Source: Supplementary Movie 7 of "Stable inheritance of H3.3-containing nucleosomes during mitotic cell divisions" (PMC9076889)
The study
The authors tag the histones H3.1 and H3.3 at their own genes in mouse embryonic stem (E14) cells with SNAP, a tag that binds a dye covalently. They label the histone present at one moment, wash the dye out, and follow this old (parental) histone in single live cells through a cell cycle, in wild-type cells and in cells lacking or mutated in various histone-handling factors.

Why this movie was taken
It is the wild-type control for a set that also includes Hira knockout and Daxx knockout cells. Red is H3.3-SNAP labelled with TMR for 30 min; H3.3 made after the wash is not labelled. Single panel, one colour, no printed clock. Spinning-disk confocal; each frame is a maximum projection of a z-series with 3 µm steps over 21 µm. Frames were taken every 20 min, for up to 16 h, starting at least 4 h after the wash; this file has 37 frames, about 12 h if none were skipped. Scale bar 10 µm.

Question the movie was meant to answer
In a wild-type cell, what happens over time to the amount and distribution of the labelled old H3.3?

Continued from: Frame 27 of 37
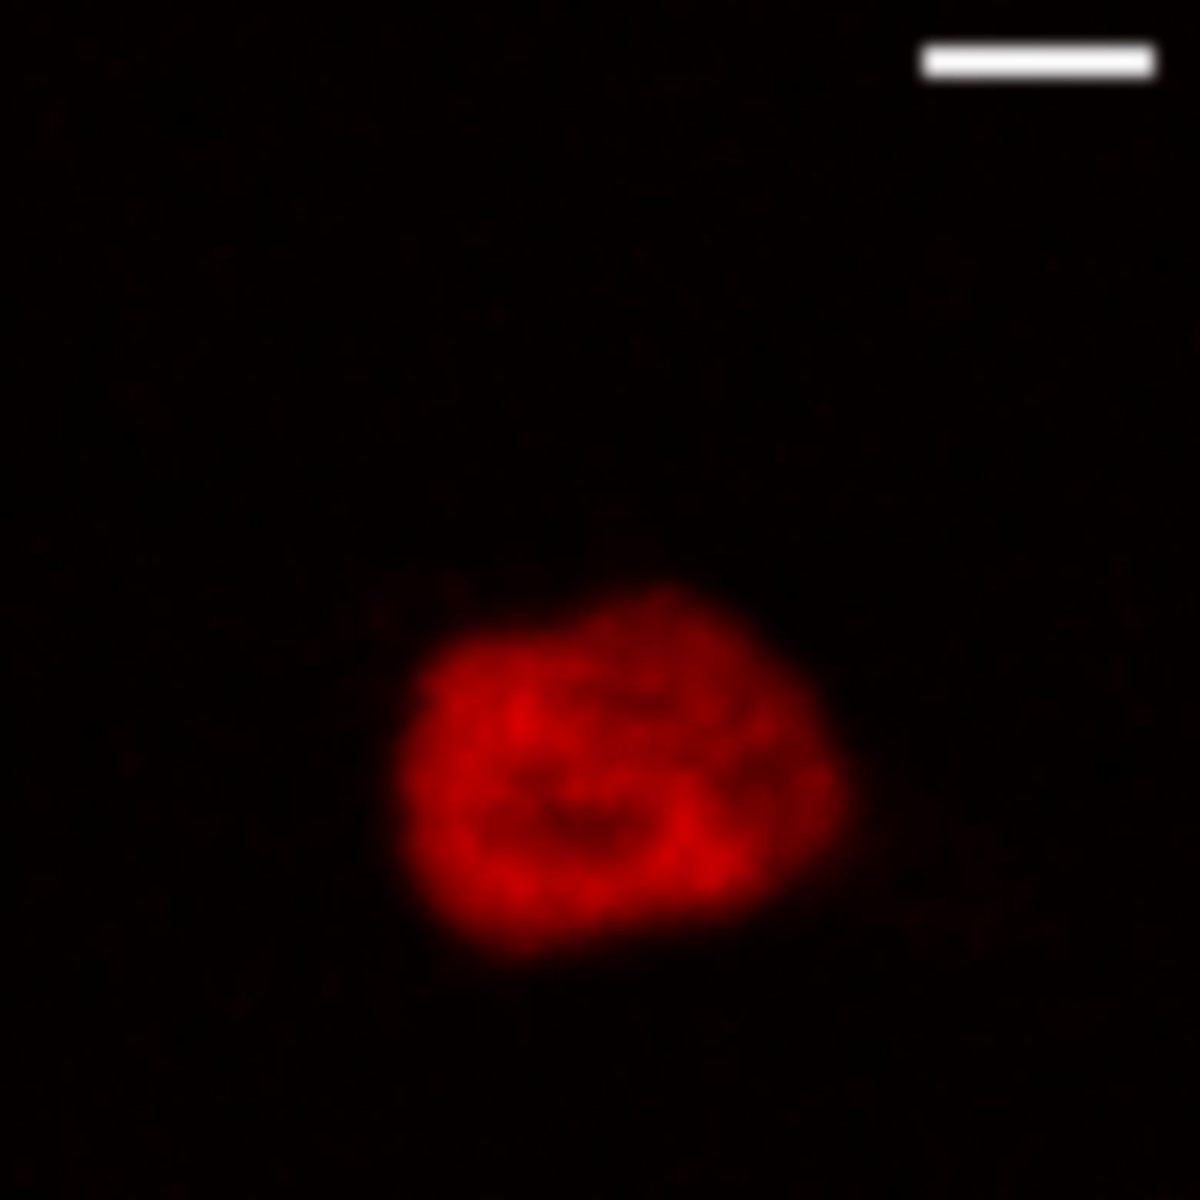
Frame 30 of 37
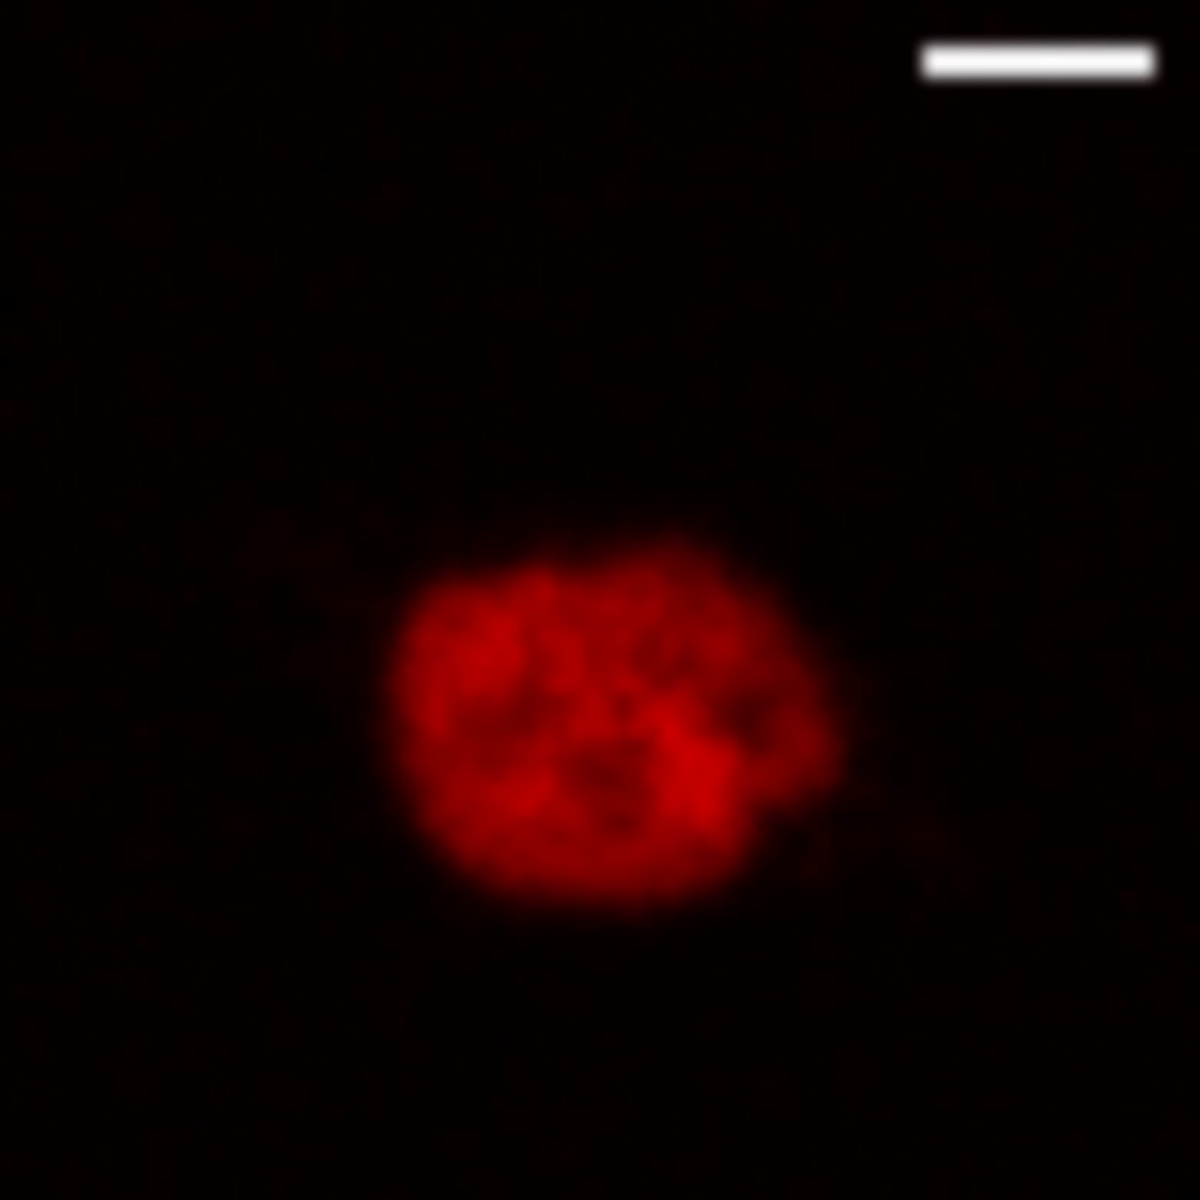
The cell is still in interphase at about 9 h 40 min, and its nucleus keeps being remoulded around a persistent interior. It first rounds up, then a corner is drawn out around the outer probable nucleolus, and a sharp notch cuts in beside it. The notch that closed earlier lay beyond this nucleolus, at the tip of the nucleus; the new one lies along its flank. The outer end of the nucleus is therefore being indented at more than one place, probably by the cytoskeleton or an unlabelled neighbour, rather than at one fixed weak point. The nucleus also shifts 2 µm one way and about 4 µm back.

The central nucleolus became one compact dark body within 20 minutes, and a separate dim area now lies to one side of it, which supports the idea that the broad dark zone was overlap. The spacing between the two nucleoli returns from about 8 to 6.5 µm.

Old H3.3 brightened beside the central nucleolus as the nucleus rounded up, then dimmed as it spread again. Mean brightness and projected area moved in opposite directions by matching amounts, so the total of labelled H3.3 did not change. The mottled texture still shows no chromosomes.

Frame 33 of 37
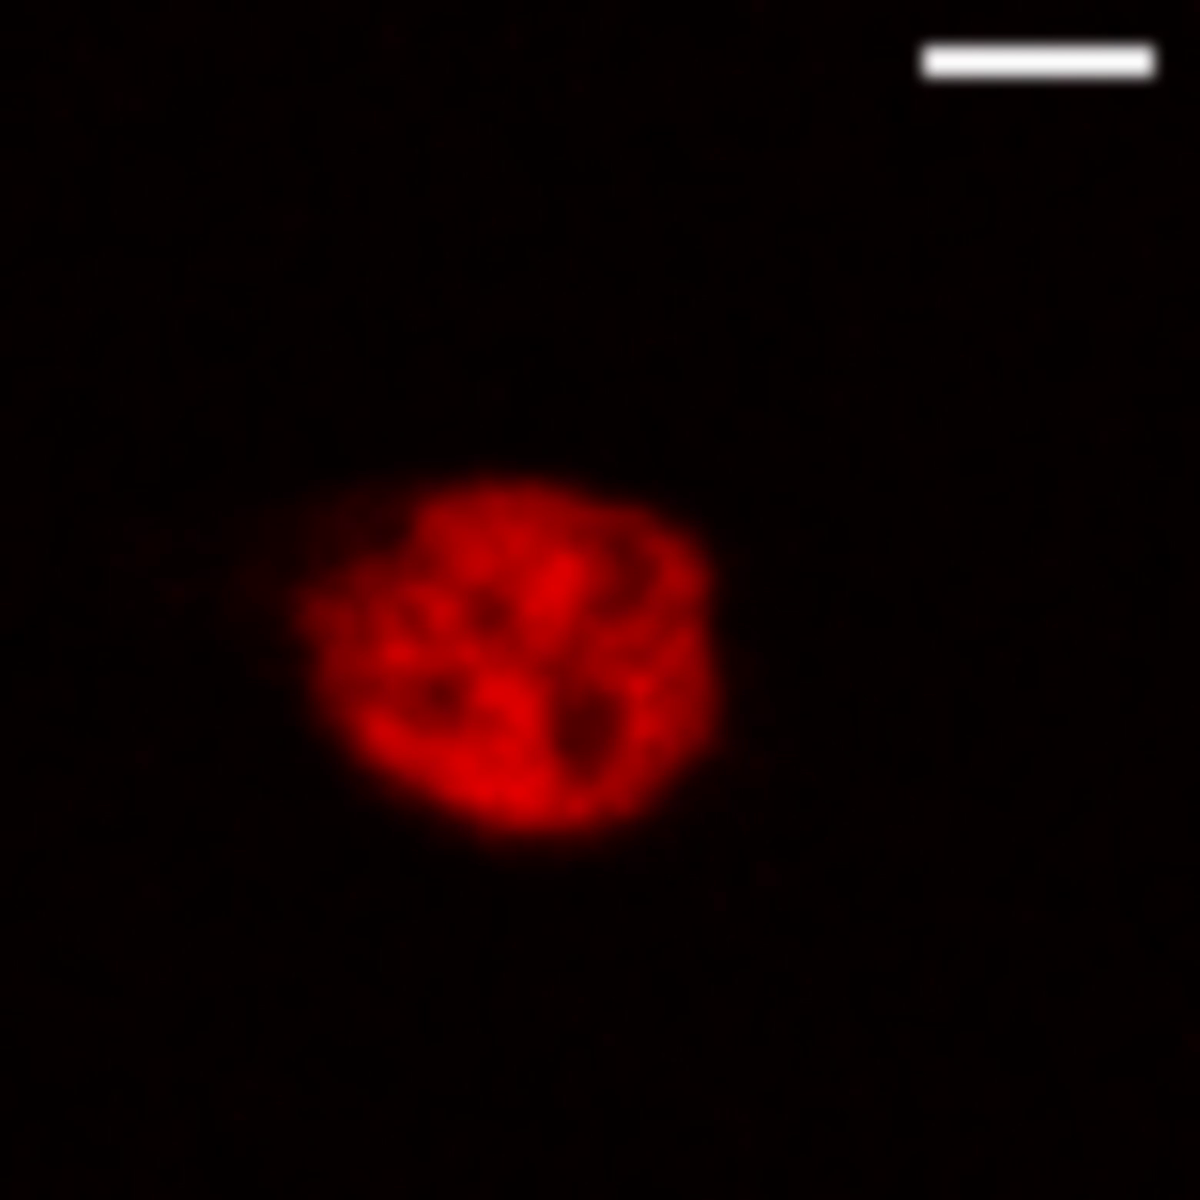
The nucleus is rounding and drawing in while old H3.3 becomes brighter and more coarsely patterned, which could be early chromatin condensation before mitosis. The pinched flank persists for 20 minutes, then fills in, and by about 10 h 40 min the nucleus has moved roughly 4–5 µm, mostly in the last step.

The label turns from mottled into a network of bright strands and patches around several sharp dark bodies. Labelled histone cannot be added, so chromatin is probably more concentrated, although better focus would also sharpen both edges and texture. Without separate chromosomes, and with probable nucleoli still present, this is early prophase at most; patchiness has appeared and faded before.

The nucleoli blurred at 10 h 20 min and are distinct again 20 minutes later. If the two clearest are the original pair, they remain about 6.5–7.5 µm apart while the line between them has tilted by roughly 50°. A third dark area did not turn with them, so this pairing is tentative.

Mean brightness rises by about 10% as the projected area falls by about 9%. The total of labelled H3.3 is therefore as high as at any time in interphase, and the brightening is contraction, not a recovery of lost histone.

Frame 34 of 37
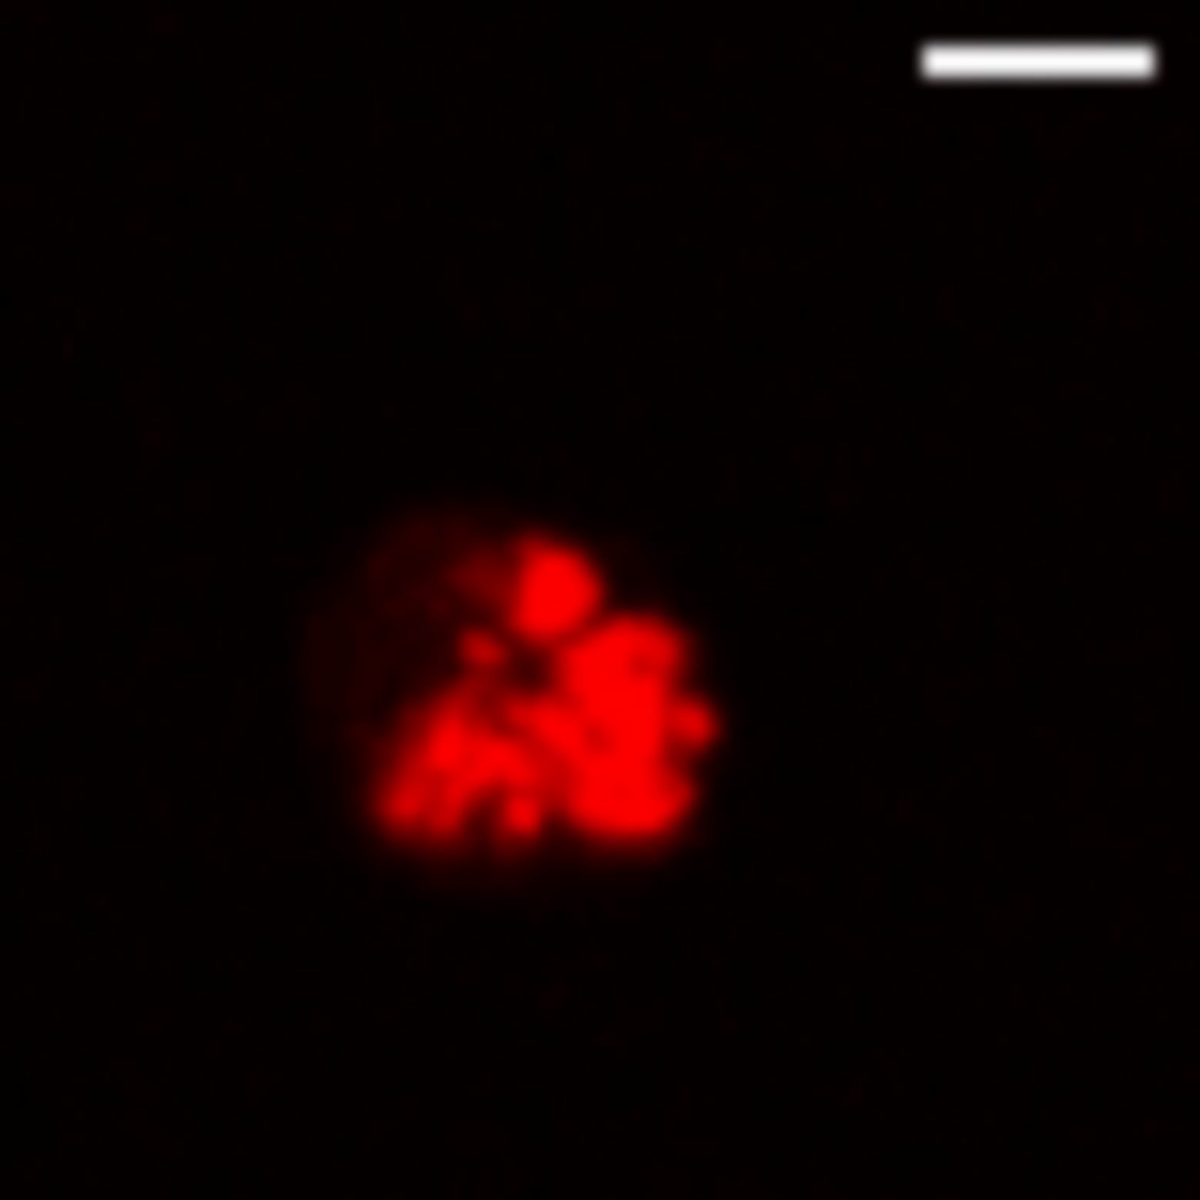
The cell has entered mitosis: within 20 minutes its interphase network has condensed into thick, very bright clumps and short finger-like arms, with dark gaps where chromatin was continuous. This supports reading the previous coarse texture as early prophase. The chromosomes form an irregular cluster, with one rounded clump and smaller pieces apart from the main mass and no single plate, so prometaphase is most likely. The smooth nuclear outline and recognisable nucleoli are gone, consistent with envelope breakdown and nucleolar disassembly, though neither is labelled. Apoptotic fragmentation could also make bright clumps, but the arm-like projections favour chromosomes.

Old H3.3 stays overwhelmingly on the condensed chromosomes, so much of it has been retained in chromatin for about 11 h of imaging. Its brightening reflects compaction, not new label, and the near-saturated signal prevents measuring the amount kept. A faint haze beside the chromosomes probably marks cytoplasm, containing a little unbound labelled histone or background dye.

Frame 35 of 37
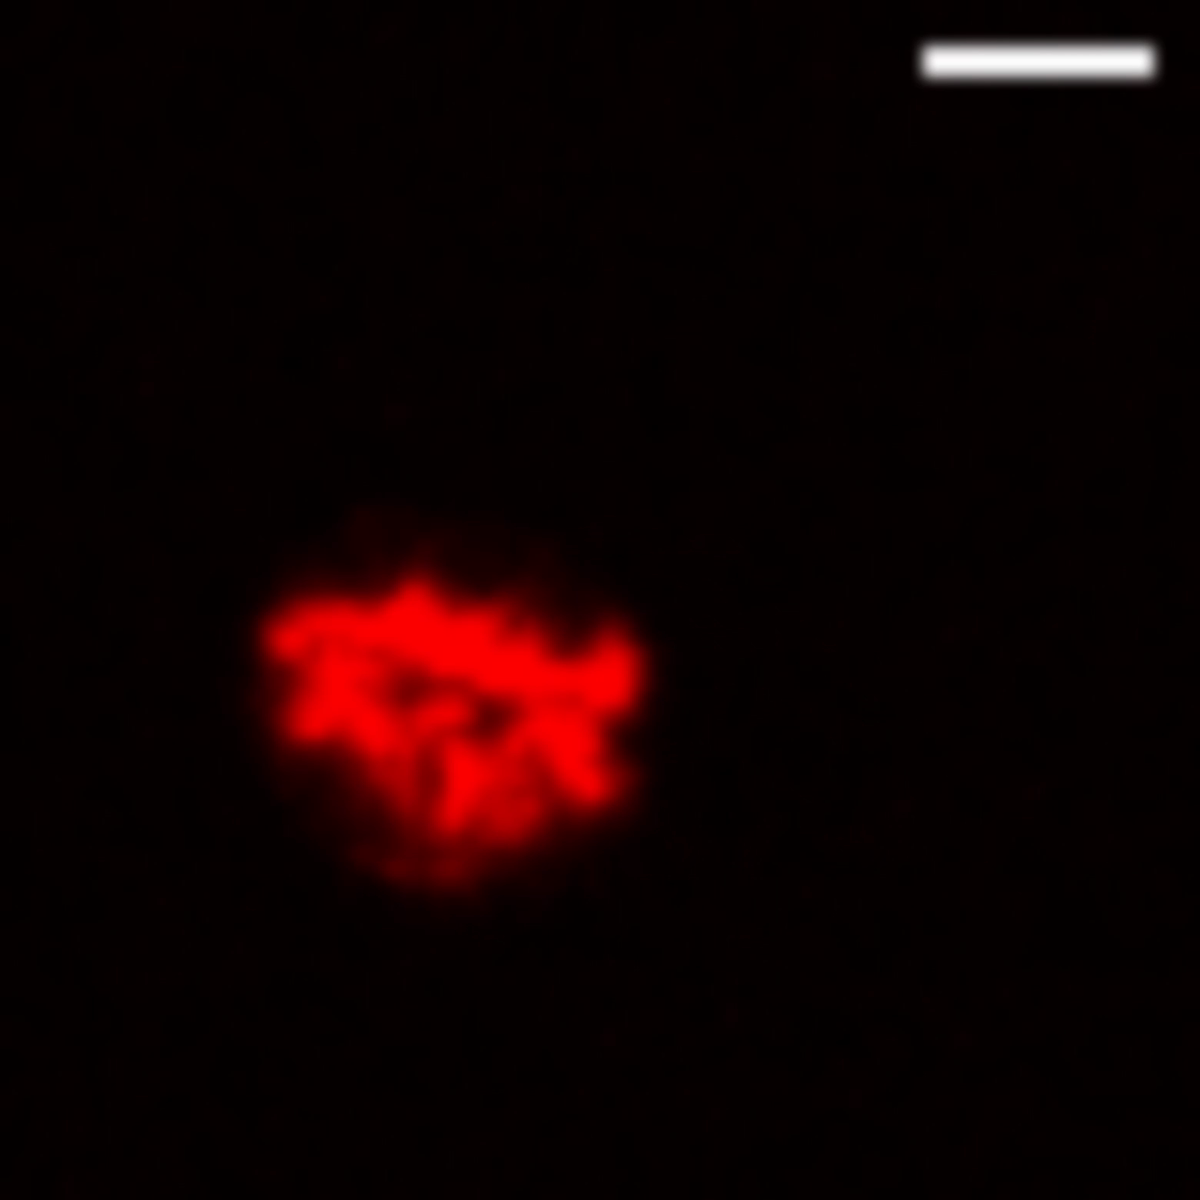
The cell is still in mitosis, and its chromosomes are being gathered into a more ordered array, probably by spindle microtubules during late prometaphase. The rounded clump that stood apart 20 minutes ago is no longer separate. Most chromatin now forms one connected mass about 16 µm long, with a dense bar along one side and finger-like arms and dark gaps on the other. This could be a partly formed metaphase plate or a ring of chromosomes seen at a tilt. An oblique early anaphase is less likely, because no two separate sets are visible.

The mass also moved 4–5 µm into the area of faint haze, which fits that haze being cytoplasm. This coherent gathering weakens the apoptosis alternative.

Old H3.3 stays on the chromosomes, including their arms, with little signal elsewhere, so mitotic condensation and movement cause no obvious release. Near-saturation still hides any modest loss, and the dimmer pieces at one edge are probably out of focus.

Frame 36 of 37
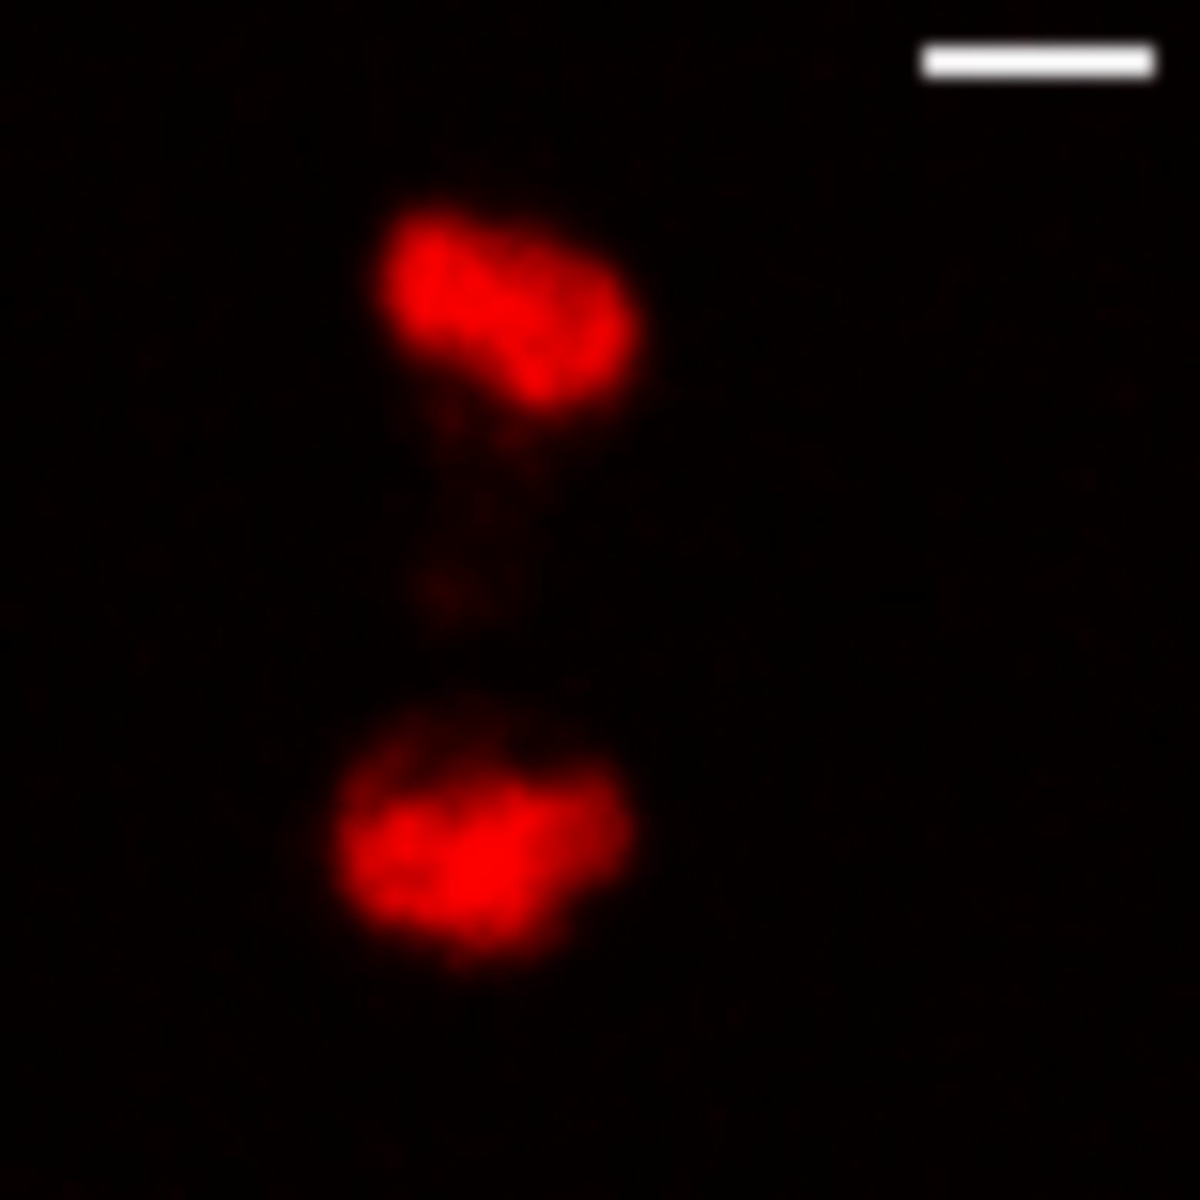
The cell has completed anaphase and divided its old H3.3 between two daughter chromosome sets, now probably in telophase. Within 20 minutes the single array has become two masses about 23 µm apart, too far for early anaphase. They separated roughly at right angles to the dense bar seen earlier, which supports reading that bar as a forming metaphase plate, and effectively rules out apoptosis. Spindle forces must have driven this, helped by elongation of the cell. The finger-like arms have merged into compact masses about 11–13 µm long, as expected when chromosomes cluster before nuclei re-form.

Both daughters carry abundant label, in masses of similar size and brightness, so inheritance looks roughly equal, though near-saturation prevents an exact comparison. The faint haze between them is probably cytoplasm; no continuous chromatin bridge is visible. The dimmer fringe facing inward on one set could be trailing arms or out-of-focus chromatin. Cytokinesis cannot be judged without a membrane marker.

